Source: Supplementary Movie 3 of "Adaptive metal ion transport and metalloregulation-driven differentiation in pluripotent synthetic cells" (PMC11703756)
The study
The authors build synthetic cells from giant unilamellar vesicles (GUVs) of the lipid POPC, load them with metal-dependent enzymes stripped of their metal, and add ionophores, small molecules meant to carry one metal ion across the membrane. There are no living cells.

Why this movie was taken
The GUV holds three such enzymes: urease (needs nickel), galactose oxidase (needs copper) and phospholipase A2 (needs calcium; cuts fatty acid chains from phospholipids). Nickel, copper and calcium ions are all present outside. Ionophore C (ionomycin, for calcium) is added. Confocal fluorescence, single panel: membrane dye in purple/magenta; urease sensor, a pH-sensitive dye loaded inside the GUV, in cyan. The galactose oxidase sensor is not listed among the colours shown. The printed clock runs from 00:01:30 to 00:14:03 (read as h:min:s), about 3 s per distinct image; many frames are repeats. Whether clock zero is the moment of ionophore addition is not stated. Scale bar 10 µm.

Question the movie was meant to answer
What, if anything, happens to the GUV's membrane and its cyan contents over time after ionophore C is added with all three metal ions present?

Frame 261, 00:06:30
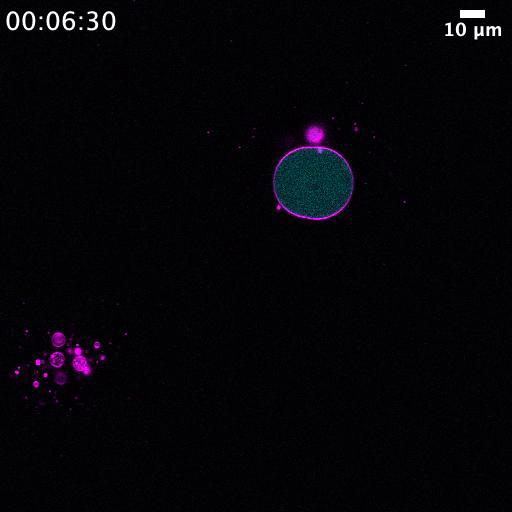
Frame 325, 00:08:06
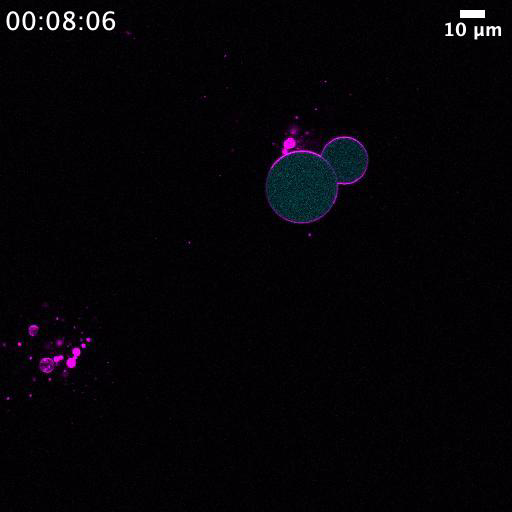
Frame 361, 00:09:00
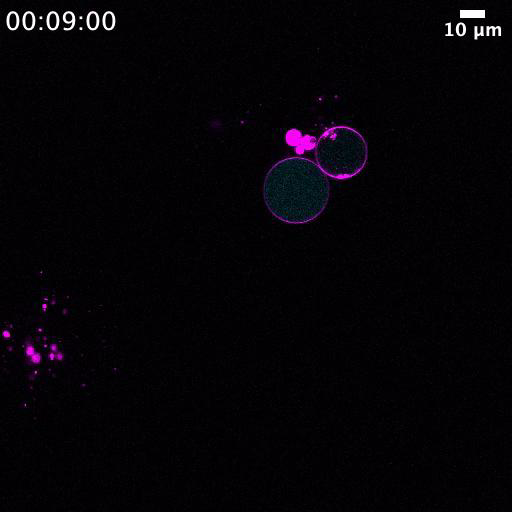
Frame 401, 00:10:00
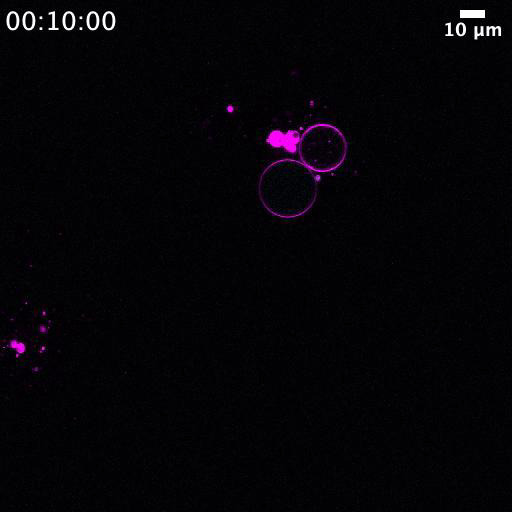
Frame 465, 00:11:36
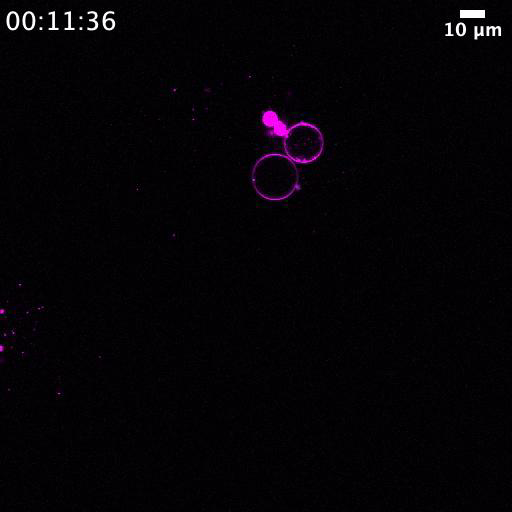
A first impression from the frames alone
Two partitioned lumens begin rapid leakage together but at different rates. Seen: both lumens start to drop steeply near 08:42, just after the junction narrows, brightens and thickens. Decay times are about 20 s in the partner and 40 s in the main body. For a well-mixed sphere, permeability scales as radius divided by three times the decay time, giving roughly 0.17 and 0.11 µm per second, so size explains only part of the difference. The main body's loss speeds up about tenfold over its earlier slow decay. Inference: a shared trigger, such as a common bilayer composition threshold or membrane damage at the junction, followed by locally different pore density. Opening of the neck as it is remodelled is a specific possibility.

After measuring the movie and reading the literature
Two touching vesicles lose dye almost together
In one pair of touching synthetic-cell compartments attacked by a lipid-cutting enzyme, both began to lose their dye within seconds of each other, just after the membrane between them brightened from about one layer's worth to two, and the smaller one emptied about twice as fast.

Not tested, and not testable here: a second pair, an inactive-enzyme pair, an inert dye in this pair, or fast imaging of the junction. Everything below is one event (1 of 1 pair).

A POPC vesicle containing a calcium-dependent lipid-cutting enzyme touches a smaller partner, and both hold the same dye. The first reader said both lumens start to empty together near 08:42, the partner faster, just after the junction changes. The pixels confirm this, with limits.

Circle fits every 3 s put the break at 520 s in both bodies. A stricter look shows the partner sagging from 513 s and the main body leaving its trend at 519 s, while a short-window fit puts the main body 3 s ahead. So the onsets agree to about 6 s. Decay times are 33-38 s and 17-21 s. Background and rims show no instrumental jump.

Until 504 s the junction is about as bright as one main-body membrane; by 510 s it is about as bright as two, and at 522 s membrane is briefly piled up there. Loss follows by 3-15 s. The order is seen; a causal link is not. A debris cluster arrives at the same time.

Size explains some to nearly all of the rate difference. Equal permeability predicts a ratio near 1.28 and equal total hole area near 2.1. The measured ratio is 1.6-2.2, or 1.37-1.79 after counting shrinkage. Different pore density is possible but not shown. Opening between the lumens did not cause the loss, since the two intensities diverge. Acid quenching is very unlikely: strong pH 7.4 buffer on both sides, a dye bright at that pH, and too little lipid to make the acid (my estimate).

The best guess is damage reaching a common threshold in two bodies sharing history and perhaps lipid. Against relying on history alone, separate vesicles in Movie 2 burst minutes apart, which keeps the junction trigger alive. Movie 1, without this enzyme, has one two-lobed vesicle that keeps its dye.

The paper reports lysis and presumed sensor leakage, stills, area curves, retention without ionophore and inert-dye loss at coarse steps, but not this pair. The nearest other paper read follows the same dye leaving separate vesicles. What is left as new is the timing in one touching pair.

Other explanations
1. Junction separation as trigger (damage at the rim of a shared membrane): about 30%. For: order of events, partner sag beginning at 513 s, membrane pile-up at 519-525 s. Against: the steep loss waits until 517-525 s; bright sheets also appear elsewhere on the partner; n = 1.
2. Acid quenching of HPTS, no leak: about 3%. Both sides contain 50 mM Tris pH 7.4, the dye is bright at 7.4, and the signal falls to near bath level. My estimate: total hydrolysis gives about 1 mM acid. Not measured here: no ratiometric or inert dye in this GUV. Sulfo-Cy5 is lost with ionophore C in other GUVs.
3. Bleaching, gain, focus: about 2% for the abrupt drop; bleaching may be part of the slow earlier decay.
4. Neck opening between the lumens as cause: under 5%. The partner/main ratio falls from 0.89 to 0.36, whereas an open neck would equalise them.
5. Debris cluster reaching the junction at 519-525 s damages both: about 10%, untested.
6. Earlier open connection (435-507 s): summed volume holds within about 5% while the partner grows fivefold at constant dye, suggesting flow from the main body. Against: a membrane line crosses the junction with about one membrane's brightness. Focal drift of the partner is not excluded.

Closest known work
PMC11703756 (source, opened): same vesicles, leakage and lysis by PLA2; no paired compartments, no kinetics at seconds.
PMC9280716 (passages read), the nearest other paper opened: HPTS leaving single GUVs under antimicrobial peptides, with leak times grouped in some conditions and scattered in others. Same: single-GUV loss of the same dye. Differs: external peptide, separate vesicles.
PMC11365115 (passages read): simulated pores form preferentially at the rim of a hemifusion diaphragm. Same: a leak site at a shared membrane. Differs: theory, fusion, pores between compartments.
Abstract only: PMC11617631 (scission stress can cause pores and leakage), PMC12415194 (lysophospholipid changes peptide leakage to all-or-none), PMC5374201 (hemifused GUV pairs).
Left as new: only the timing of leakage in one touching pair relative to its junction changing, under an internal lipase.

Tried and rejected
Focus or gain jump (bath and rims steady). Acid quenching (with my acid estimate). Neck opening between lumens during the leak (ratio diverges). My own earlier reading that equal conductance explains the rates: weakened by the shrinkage correction. Exact simultaneity: narrowed to about 6 s. Repeats in Movies 1 and 2: none or not testable. Red signal depends on membrane orientation and attached sheets, so the 'one' and 'two' membrane readings are approximate.

